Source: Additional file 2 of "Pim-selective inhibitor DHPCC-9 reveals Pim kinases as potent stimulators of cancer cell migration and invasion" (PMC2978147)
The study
The authors use DHPCC-9, a small-molecule inhibitor of the Pim family of serine/threonine kinases (Pim-1, Pim-2 and Pim-3), to ask whether these kinases have a role in the motility of adherent cancer cells.

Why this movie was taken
To follow scratch wounds in more detail than manual photographs allow, and to compare the inhibitor with its solvent with and without serum. The cells are PC-3, a human prostate adenocarcinoma line, plated on 24-well plates and scratched 24 h later with a 10 µl pipette tip; fresh medium with the treatment was then added. Images come from an automated IncuCyte system; they are greyscale and no fluorescent marker is described. Four panels: A, DMSO (solvent control), 10% serum; B, 10 µM DHPCC-9, 10% serum; C, DMSO, no serum; D, 10 µM DHPCC-9, no serum. The percentage in each panel is probably the wound confluence calculated by the software. The clock, at lower right of panel D, runs from 0 to 46 h over 24 frames (about 2 h apart if evenly spaced). No scale bar is given.

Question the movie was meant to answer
How do the cells and the scratch wound behave over time in each of the four conditions, and do they differ with treatment or serum?

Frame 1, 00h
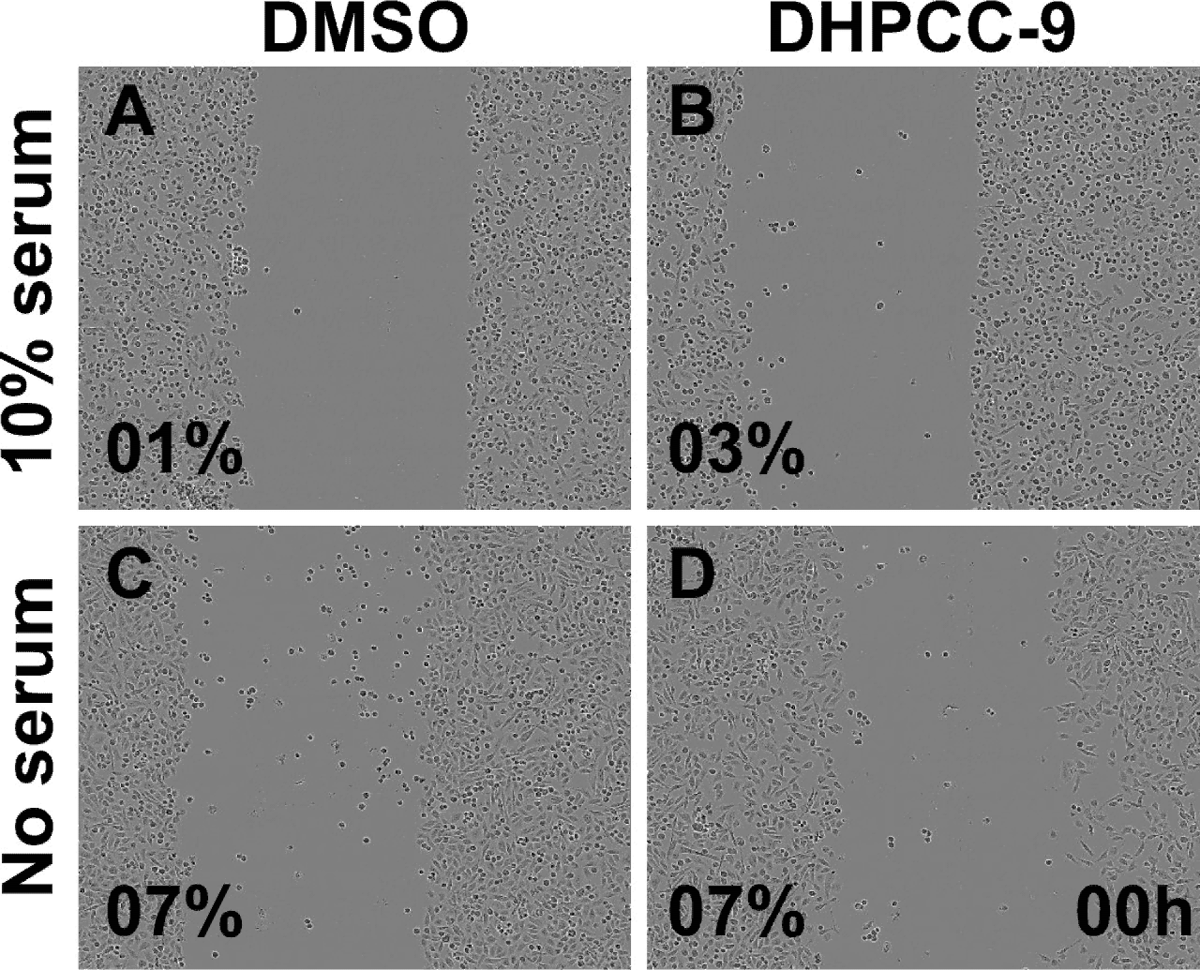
Each panel holds PC-3 prostate cancer cells that have just lost a strip of neighbours to a pipette tip. Cells at a fresh margin normally respond by extending actin-driven lamellipodia into the open space, gripping the substrate through integrin adhesions and pulling forward. PC-3 cells hold together loosely, so they often advance as individuals rather than as a tight sheet. Serum supplies growth factors, attachment proteins and lysophospholipids that promote both migration and division, so the serum-free pair should reduce, though not abolish, the part that proliferation plays in closure. DHPCC-9 tests whether Pim kinase activity, known from other work to support survival and growth, also drives motility.

At 0 h no margin has visibly begun to advance, and confluence is only 1–7%. Much of that is probably rounded, bright-edged cells lying in the gap, most numerous in C; these are likely dislodged by the tip, and could re-attach or wash away. The populations do not start alike: many cells in A and B are compact and rounded, whereas those in C and D are more spread and spindle-shaped, and D is sparser, with a ragged right margin. An inhibitor effect this early is unlikely, so these differences probably reflect plating, scratching or handling, and each wound should be judged against its own start.

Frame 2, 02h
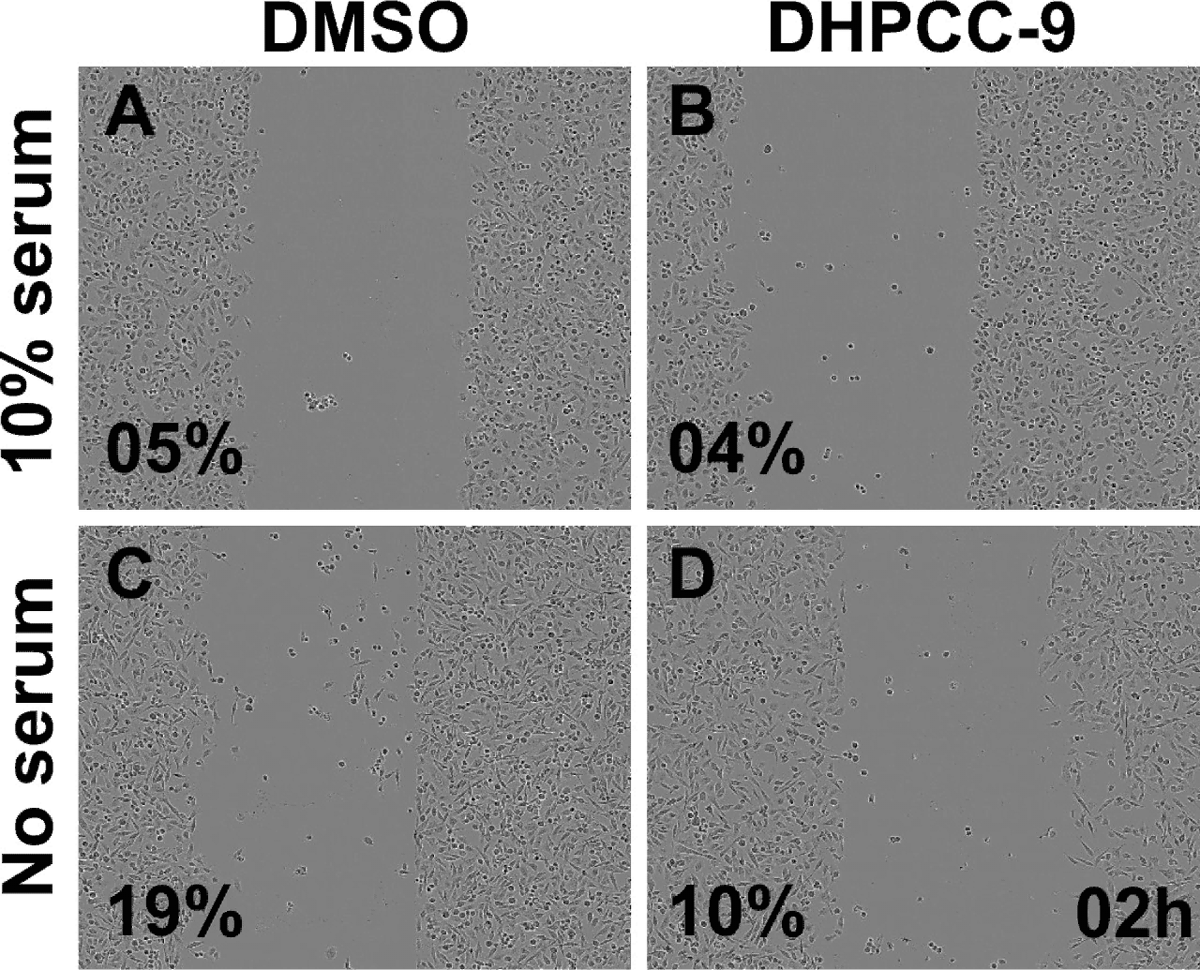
The cells are mostly recovering adhesion and shape, and only C's left margin has clearly begun to close its wound. In A and B, many compact cells have flattened and lengthened, which supports the idea that their initial rounding came from handling. It happens in both panels, so DHPCC-9 does not visibly block this re-spreading, which probably depends on integrin adhesions and actin remodelling.

C rises most, from 7% to 19%, largely because cells along the whole of its left margin have stepped in by about 5–6% of the gap width, while the right margin spreads out to a straighter edge. Some strays have gone from round to spindle-shaped, so they have re-attached, but together they cover no more of the gap than before. That cells spread and step without serum suggests they use matrix left on the plastic or that they secrete themselves. Most loose cells in B remain round and sit in different places, so they are probably still floating.

A (1 to 5%), B (3 to 4%) and D (7 to 10%) show little margin movement; a clump of dislodged rounded cells has dropped into A's gap and adds to its score. C's lead over D is a real early advance on one side, but it comes too soon to credit to the drug-free medium alone.

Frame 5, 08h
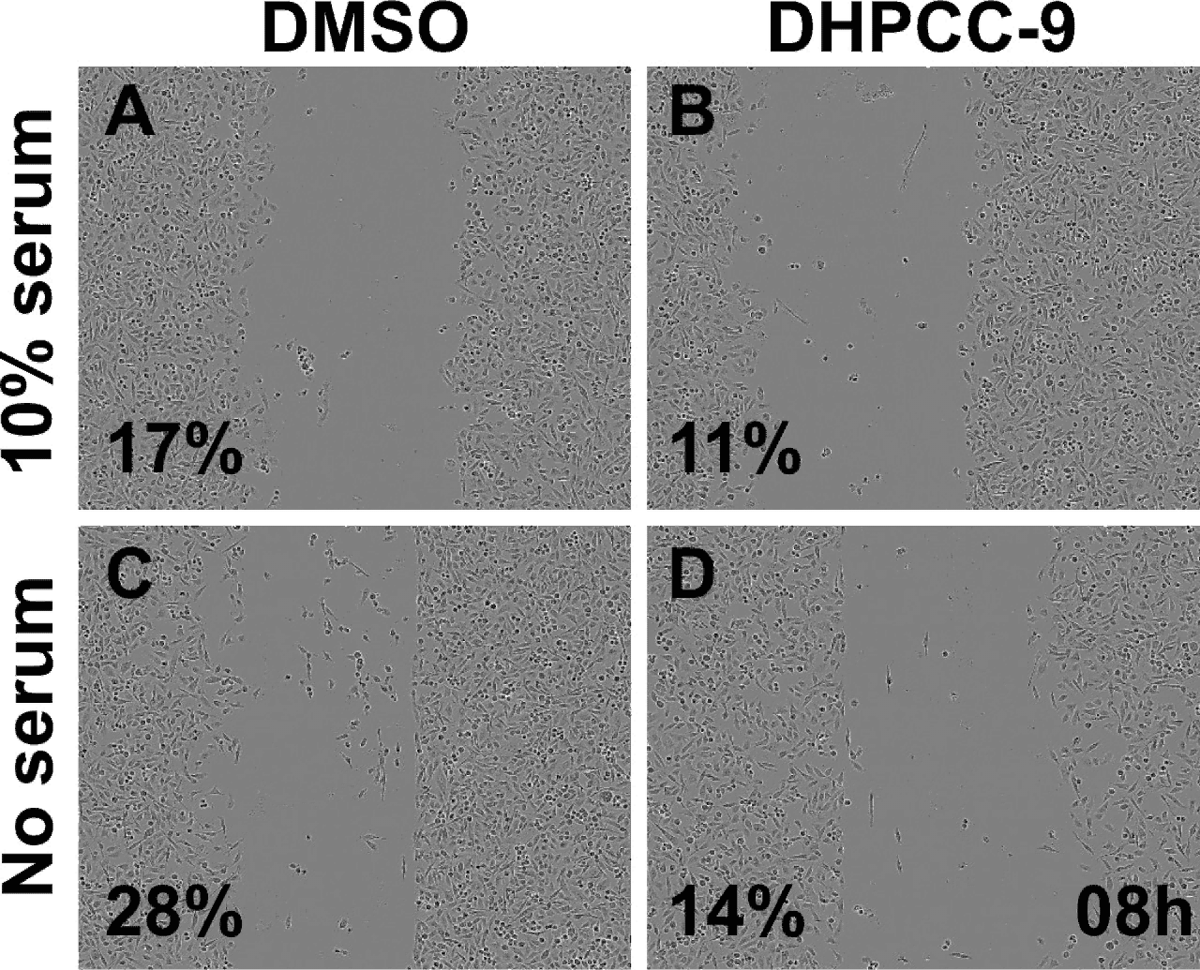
The serum-fed margins now begin to migrate, joining a margin in C that has been moving since the start, and the solvent wells gain more than their inhibitor-treated partners. In A, cells from both sides loosen and step into the gap largely as individuals (5 to 17%), and the fronts have together crossed about 7% of the gap. B's margins also advance, but about half as far (4 to 11%), so DHPCC-9 slows movement without abolishing it. Six hours is short against a PC-3 doubling time of about 33 h in other work (PMC12715057), so motility and spreading probably explain this better than division.

Without serum, C gains 5 points by 4 h, then about 2 per interval (28%). Most of this is its left margin, which has now moved in by roughly 12–20% of the gap, sending single cells ahead, while the strays rearrange without covering more ground. C's cells therefore crawl well without serum, at first faster than A's. Its right margin has instead become a nearly straight line, edged by cells elongated along the scratch. D's left edge looks similar, and D stalls at 14% after 6 h. A tip-scored groove or scraped matrix may be guiding or blocking these cells, so D's stall cannot yet be credited to Pim inhibition alone.

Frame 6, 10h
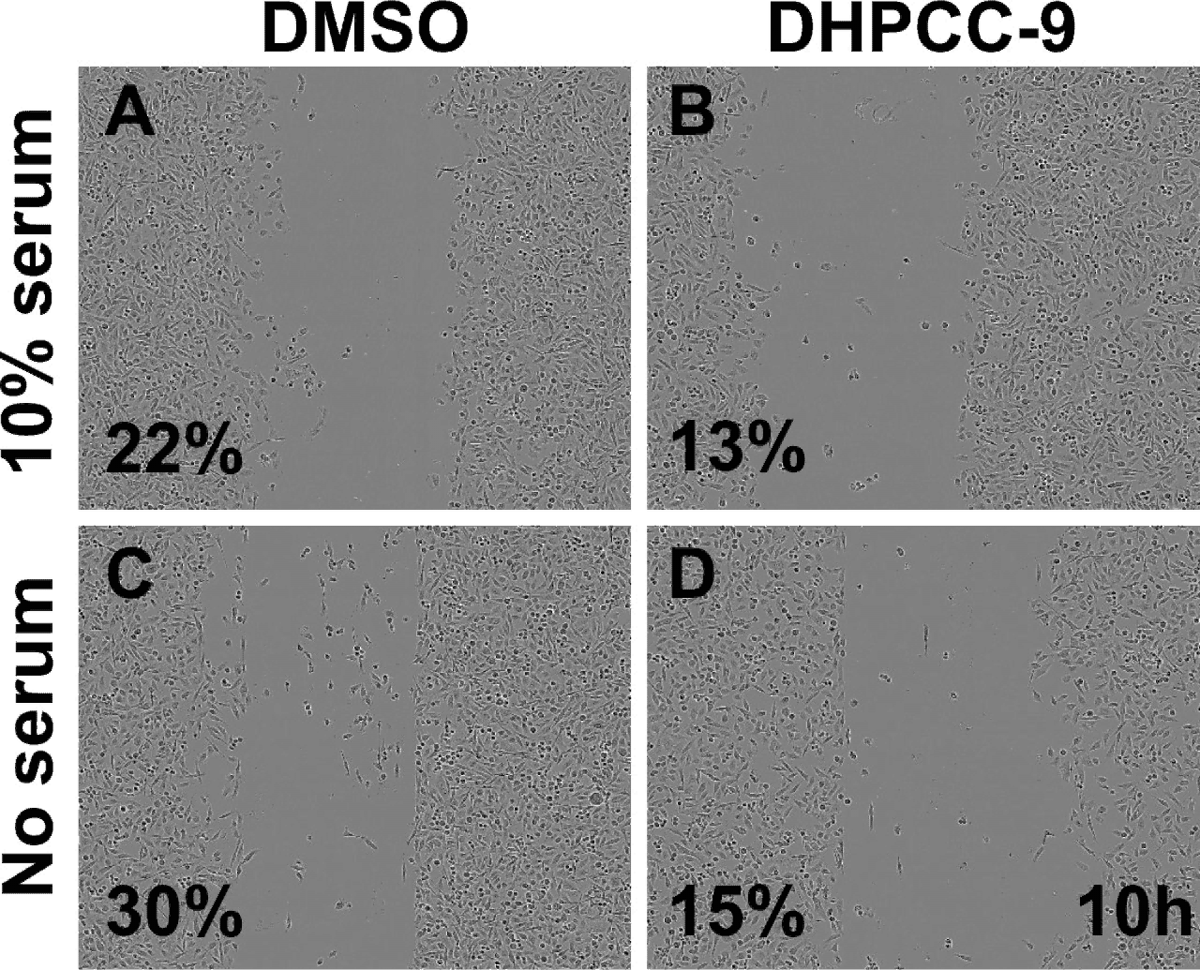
The serum-fed solvent cells are now closing fastest. In A (17 to 22%), both fronts advance, and near the left margin a tight clump of rounded cells loosens into separate, spreading cells. These have probably re-attached and are crawling apart, so part of A's gain is dispersal rather than front advance. B's margins creep inward (11 to 13%). It has gained 10 points since the start against A's 21, consistent with DHPCC-9 slowing motility, though not proof. Several of B's stray cells now hold position yet stay round; they have probably settled, so my "still floating" reading no longer fits them, but they have not spread.

Without serum, C (28 to 30%) and D (14 to 15%) gain little. Single cells from C's left margin line up along the scratch, supporting a groove or altered matrix that steers them. D's left edge is similarly straight, while its ragged right side edges inward, so DHPCC-9 does not abolish movement there.

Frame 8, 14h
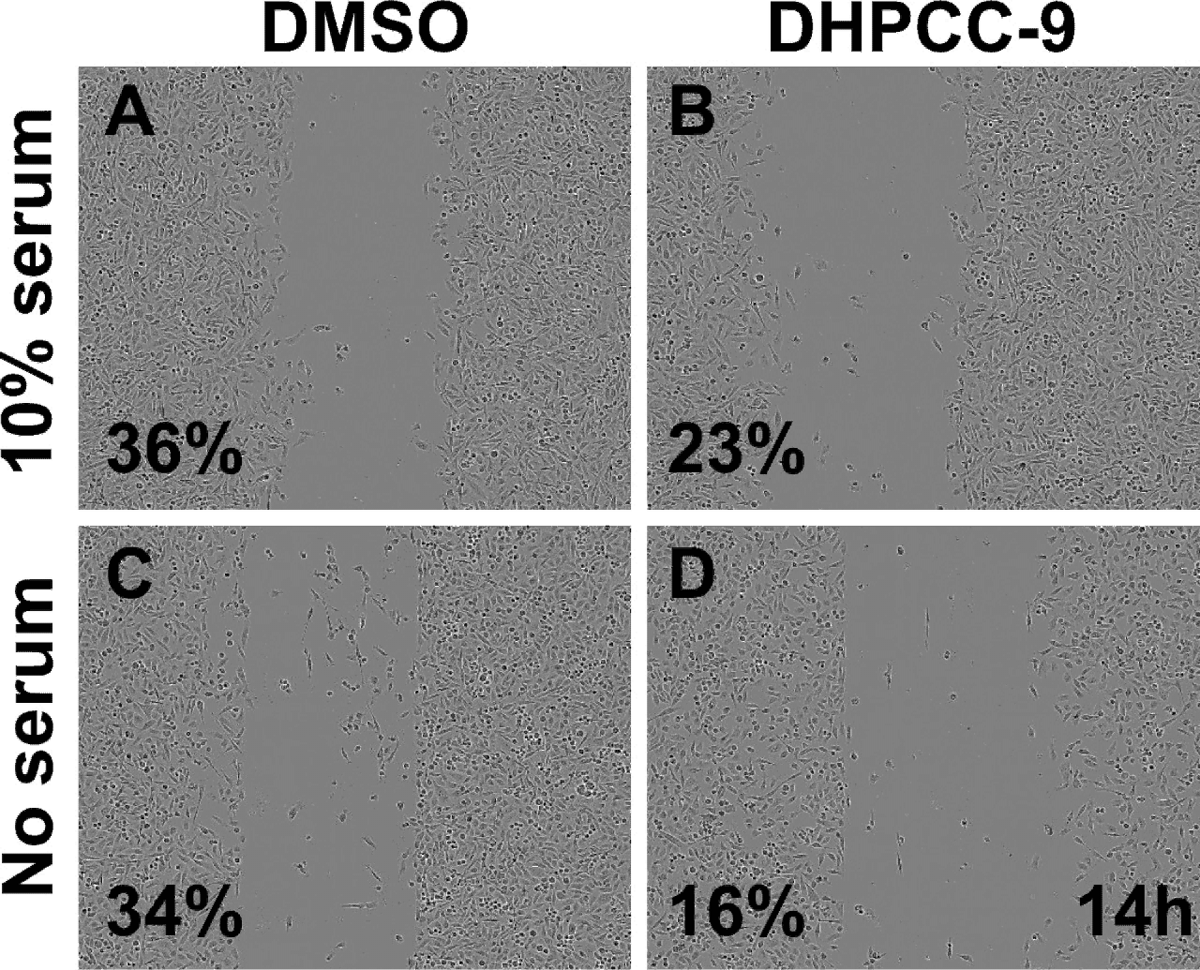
Serum now separates the wells more clearly than the inhibitor does. Both serum-fed populations speed up: A gains about 7 points per interval (22 to 36%) and B about 5 (13 to 23%). A overtakes C mainly by true front advance, as its left margin moves in and absorbs many of the dispersed cells ahead of it. B's left margin loosens into elongated cells stepping into the gap, and a few of its strays are now angular or spindle-shaped, so my note that they had not spread no longer holds for all of them. DHPCC-9 therefore seems to slow migration and spreading, here to roughly 70% of A's rate, rather than block them.

Without serum, C slows (30 to 34%), its strays still spread along the scratch, and D barely gains (15 to 16%). Straight edges persist only in these wells, so missing serum attachment proteins or motility signals may explain them as well as a groove does. D's near-arrest could reflect the inhibitor adding to serum loss, but its sparse start is a confounder.

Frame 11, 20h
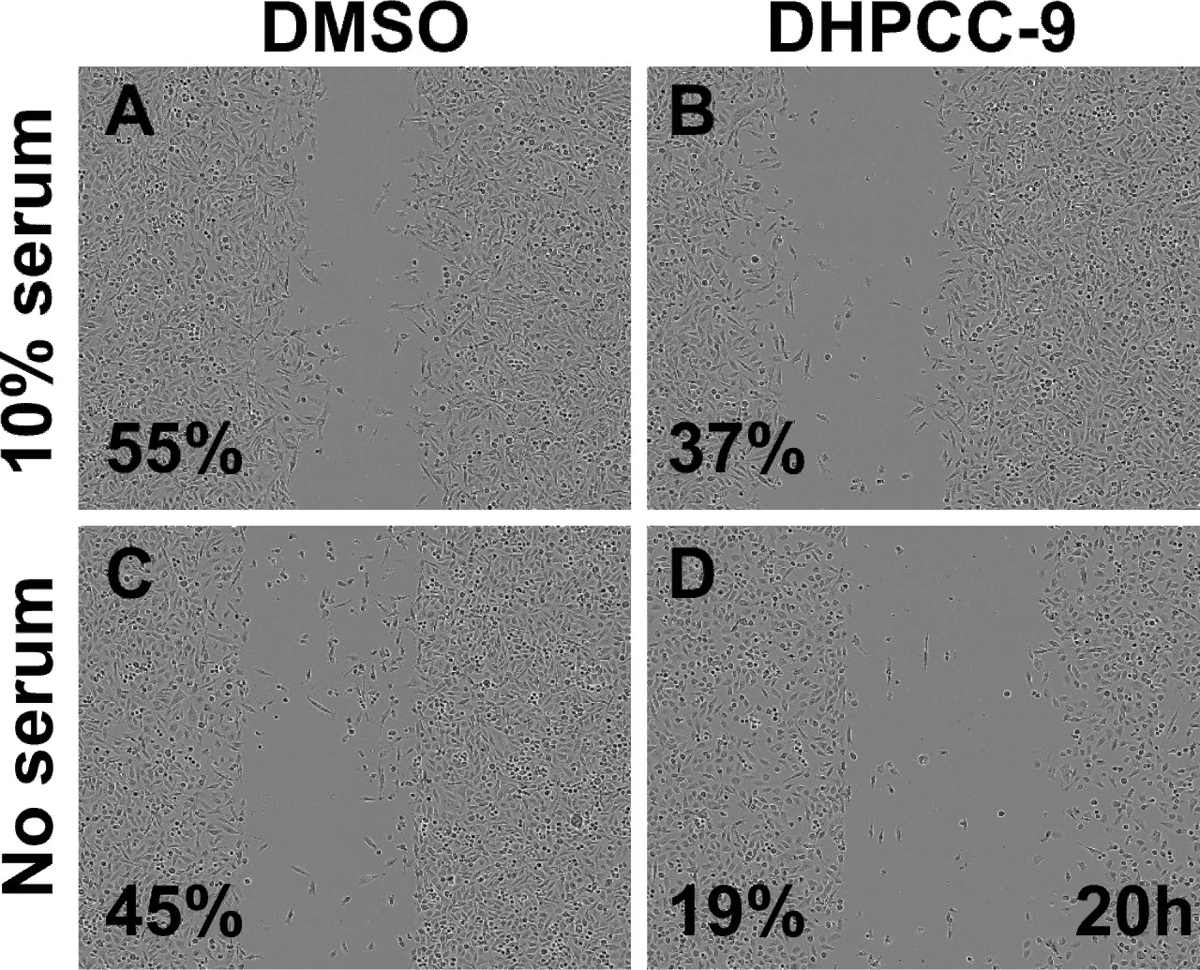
With serum, both populations keep migrating from each margin, and DHPCC-9 still slows them without stopping them. A's fronts push in as elongated single cells with denser cells following (36 to 55%). B's do the same more slowly (23 to 37%), again near three-quarters of A's rate. So Pim inhibition probably reduces the speed or persistence of crawling rather than the ability to crawl, though division may now add cells to both.

Without serum, C pauses, then gains (34 to 45%). Cells at its left margin fill in behind a now straight line without crossing it. On the right, the dense edge still reads as a line, but after about 16 h loose cells collect just beyond it, especially lower down, so the strip in front goes from about a quarter to nearly half covered. This side has begun to leak cells forward. D barely gains (16 to 19%), and many cells in its sheet look shorter and more compact than before, the elongated share falling from about 36% at 8 h to about 27%, while C's keep roughly a third. D's cells may be losing the polarity needed to migrate; D's sheet is sparse, so crowding is an unlikely cause. C's renewed rise weakens my claim that serum separates the wells more than the inhibitor, although front positions still support it.

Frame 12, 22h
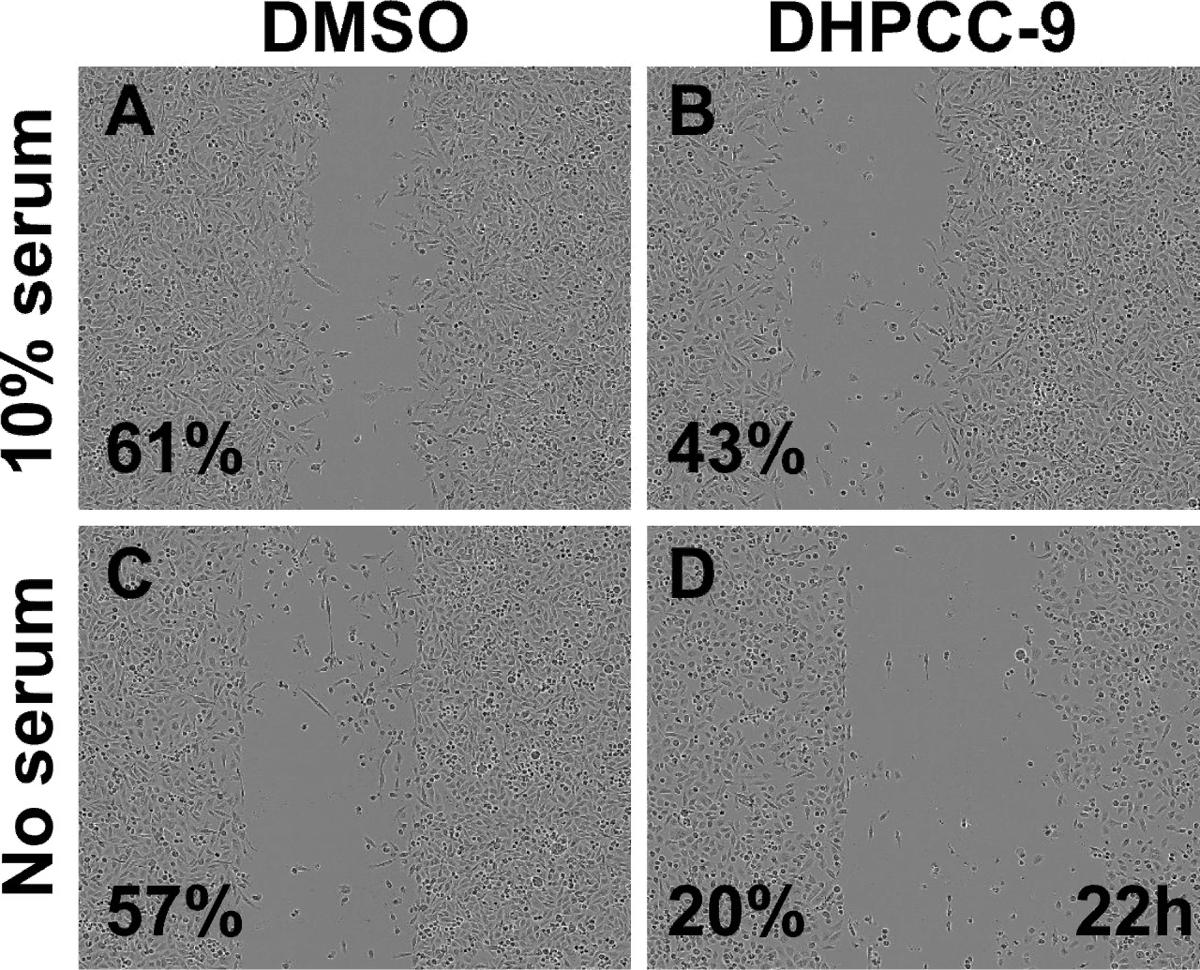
With serum, both populations keep crawling inward, and this time the inhibited wound seems to keep pace: A (55 to 61%) and B (37 to 43%) each gain 6 points. Single elongated cells still lead from A's margins. Much of B's gain comes instead from loose cells scattered in its gap, where cover has roughly doubled in mid-wound within one interval, several of them round or faint. One interval cannot show that Pim inhibition is wearing off, and this one owes too much to strays to measure crawling.

Without serum, C's jump (45 to 57%) is not matched by closure. The left margin holds its line and the lower gap stays largely bare, while loose cells multiply in the upper gap and beside the right edge, some stretched along the scratch. Covered area looks only about 5 points higher, so the software is probably over-scoring dispersed cells. D also has more loose cells, near its right side. Their appearance in B, C and D together suggests cells shed or washed in, rather than migration. D's fronts remain nearly arrested (19 to 20%), and many cells in its sheet stay compact and polygonal; C's keep a larger share of spindles. Some of D's strays stay spindle-shaped, so not every treated cell has lost polarity.

